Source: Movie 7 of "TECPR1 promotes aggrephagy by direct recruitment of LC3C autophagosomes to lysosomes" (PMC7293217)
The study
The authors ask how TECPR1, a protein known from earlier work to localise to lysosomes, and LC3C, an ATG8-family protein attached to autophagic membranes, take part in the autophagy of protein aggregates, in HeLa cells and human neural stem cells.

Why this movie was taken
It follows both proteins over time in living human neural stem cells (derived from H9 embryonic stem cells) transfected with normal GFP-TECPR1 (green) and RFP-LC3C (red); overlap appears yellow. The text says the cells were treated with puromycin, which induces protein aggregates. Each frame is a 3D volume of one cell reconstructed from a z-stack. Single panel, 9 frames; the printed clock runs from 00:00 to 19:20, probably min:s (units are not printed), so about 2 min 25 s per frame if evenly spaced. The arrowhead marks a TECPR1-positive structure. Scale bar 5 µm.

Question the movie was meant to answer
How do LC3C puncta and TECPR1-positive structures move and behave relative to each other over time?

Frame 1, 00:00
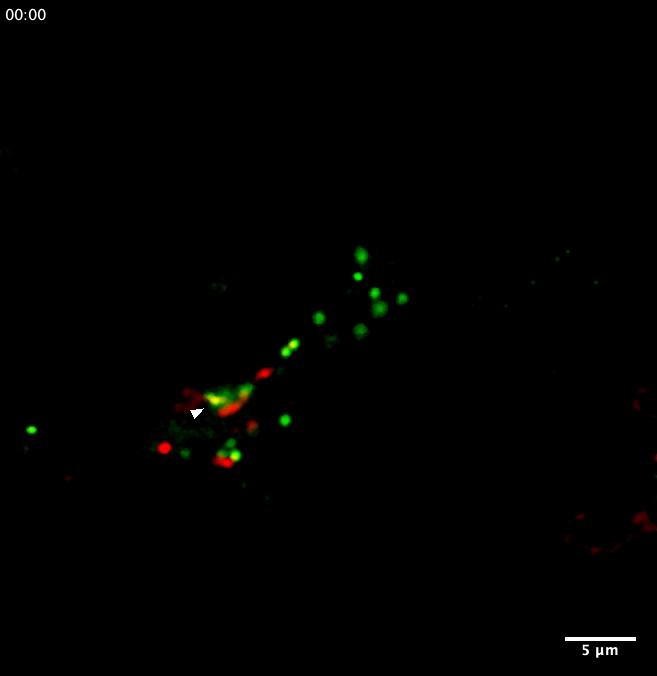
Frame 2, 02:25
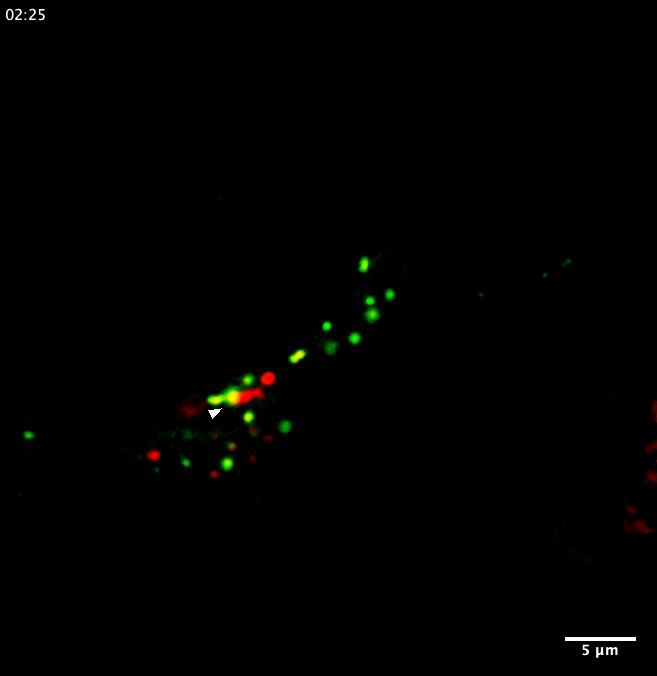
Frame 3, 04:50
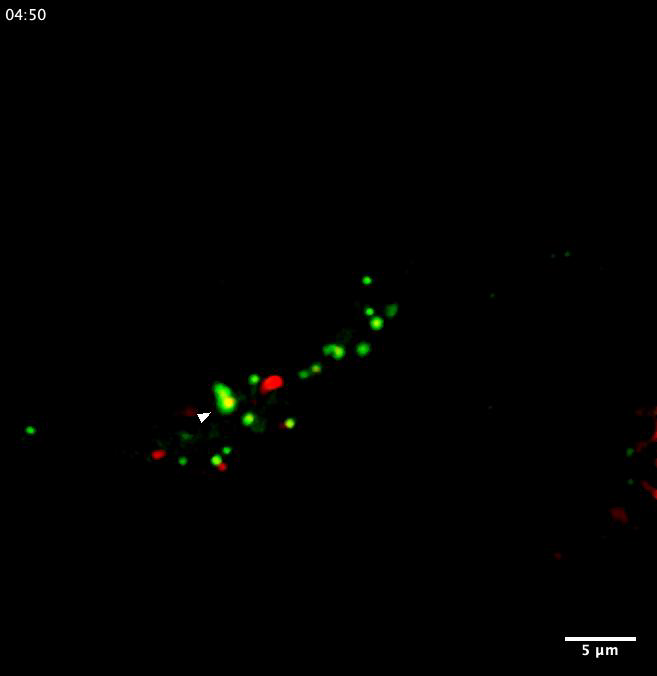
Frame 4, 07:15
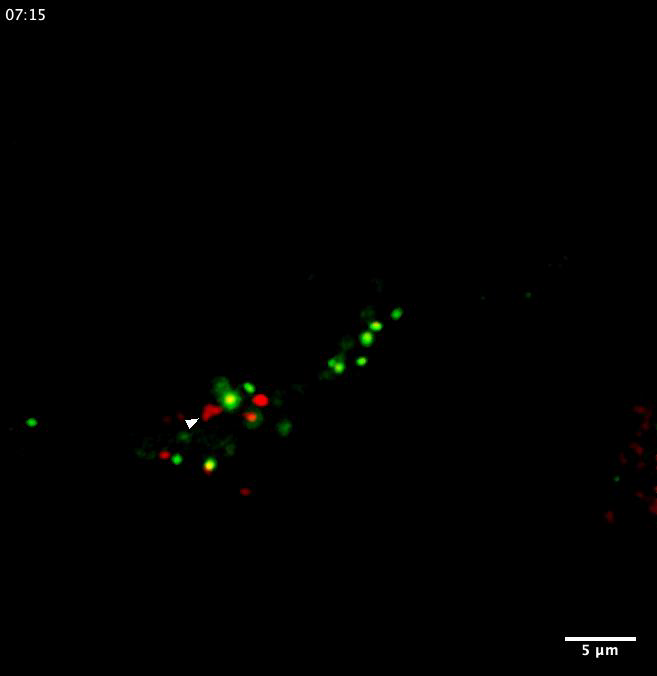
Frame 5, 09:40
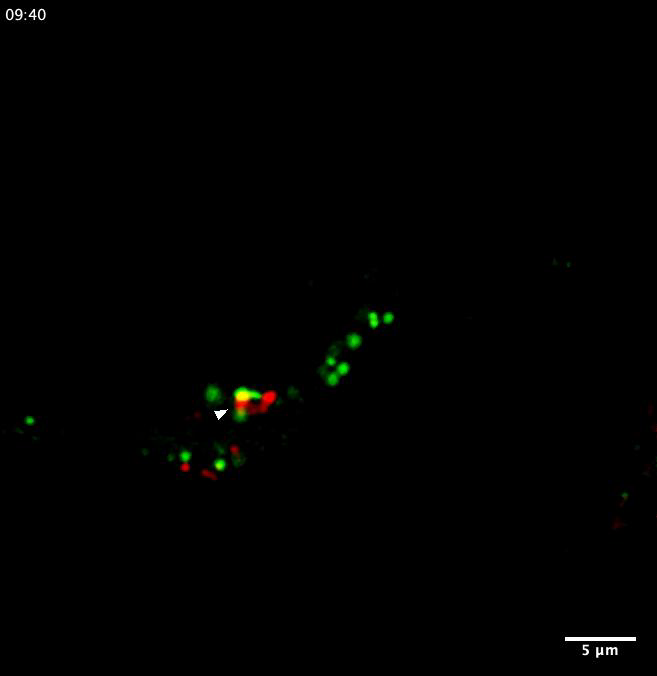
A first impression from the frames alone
LC3C outside TECPR1 bodies vanishes while a bright LC3C core inside a TECPR1 body persists. Frames: bright TECPR1-free LC3C bodies are common at first and absent at 19:20; total LC3C falls by about 70% while TECPR1 holds steady; yet the arrowhead body still shows one of the brightest LC3C cores. Established: ATG4 removes ATG8 proteins from the cytosolic face of autophagosomes, while copies on the inner membrane are protected, and RFP resists lysosomal acid. Inference: LC3C exposed to cytosol may be stripped or turned over and only enclosed LC3C survives, so the rising overlap fraction would come from selective loss rather than capture. Bleaching is a serious alternative, since LC3C also fades in the neighbouring cell.

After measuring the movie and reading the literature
Autophagy marker fades while one body gathers it
In the one cell filmed, the red autophagy marker dims both outside and inside most lysosome-like bodies, and the one body that stays bright gains marker as a neighbour merges into it, so the movie does not show that enclosed marker is protected, although its cause of dimming cannot be tested.

What cannot be tested comes first. There is one cell, no fixed-cell bleaching curve, no raw data and no test of ATG4 or membrane side. The cause of the LC3C fade is therefore open.

The observation holds in this cell. Displayed LC3C falls 70-79% in 19 minutes while TECPR1 hardly changes. LC3C bodies free of TECPR1 go from four to eight early on to none, although at a lower display threshold some free signal remains. The arrowhead body stays the brightest.

The proposed explanation, that enclosed LC3C is protected while exposed LC3C is stripped, is not supported. LC3C in the other TECPR1-covered areas falls to 0.22 of its first value, close to 0.21 for the whole cell. One isolated TECPR1 body fades at 0.082 per minute, one free body at 0.103, and a large free body does not fade over the first five frames. The arrowhead body is the exception, and it takes in a neighbour: in frames 7 and 8 an LC3C body touches and overlaps it, and by frame 9 it is no longer separate.

Several measurements go against my reading. Free LC3C falls faster than enclosed LC3C at every setting (for example 0.200 against 0.078 per minute). The match between enclosed and whole-cell fading fails if counted from frame 5 (0.63 against 0.30), and so does the balance between LC3C missing from the free pool and LC3C gained by the arrowhead body (580 against 81); from frames 1-4 it balances (240-272 against 216-272). A second free body coincides with TECPR1 at frame 6, and its red is not at that place at frame 7. Some free LC3C may thus be lost without capture. I put fade plus merging at 60%, selective stripping at 12%.

Bleaching and clipping alone fit poorly: uniform dimming of frame 2 keeps free and covered LC3C in a ratio near 1.3-1.5, whereas the last frame gives 0.04. Clipping is real, since Movie 8's red channel shows 23 bodies where Movie 7 shows 15.

The paper already reports that TECPR1 bodies fuse with several LC3C puncta and that LC3C has exposed and protected pools. ATG4 removal of LC3C is published. Nothing biological is left as new.

A by-product is useful to readers. Movie 8, described as one time-point, matches Movie 7's red at 02:25 and green at 07:15 under one shift. Its colours appear to come from moments about five minutes apart, so its red-green contacts should be checked against raw data. Movie 7's own channels are in step.

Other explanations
A. Selective stripping of exposed LC3C (ATG4), enclosed LC3C protected: about 12%. For: faster loss of free red at every setting; unbalanced budget from frame 5. Against: most enclosed red also falls; one large free body does not fade for 5 frames; the bright core receives material. ATG4 and membrane side are untested.
B. Bleaching plus clipping alone: about 13%. For: steady red fall, steady green. Against: uniform dimming of frame 2 with three black-point offsets keeps off-green/on-green red at about 1.3-1.5 wherever signal remains, while frame 9 is about 0.04 (18/436).
C. Red bodies leaving the imaged depth, or lysosomal degradation of LC3C: about 15% together as main cause. Green is stable, which argues against general defocus only.
D. Movie 7 channels out of step: rejected. Red-green correlation peaks at lag 0 (0.519; other lags 0.285 or less); the isolated body coincides in both channels within 3 px in 5 of 5 frames in which it is measurable.

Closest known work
PMC7293217 (source, passages opened): nearest. Same: LC3C puncta fuse with TECPR1 bodies; exposed and protected LC3C pools. Differs: no decay measured. 
PMC6945063 (passages opened): nearest for the proposed mechanism; ATG4 removes LC3C, phosphorylation by TBK1 protects it, and outer-membrane LC3 is deconjugated just before or after lysosome fusion. Differs: no TECPR1 and no tracking of single bodies in the passages read. 
PMC8408152 (passages opened): ATG4D as main delipidating enzyme. 
PMC9794774 (passages opened): deliberate bleaching leaves signal in closed autophagic compartments; uses a freely moving cytosolic protein. 
PMC4502450 (abstract opening only): red proteins bleach more than green, in a fungus.
Left as new: nothing biological that this movie establishes; only the measured fade and the Movie 8 channel mismatch.

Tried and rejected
Neighbour cell as bleaching control: moves at the image edge. Uniform-bleach simulation: does not reproduce the split. Channel lag within Movie 7: none. Mass balance as proof of capture: holds from frames 1-4 at threshold 25, fails from frame 5 and is uneven at threshold 1, so used only as weak support. Object counts, frame 2 to 9: free 8 to 0, enclosed 8 to 3, too few to prove selectivity. Movie 9 as bleaching control: different interval and settings. A wrong frame-1 core position was corrected.

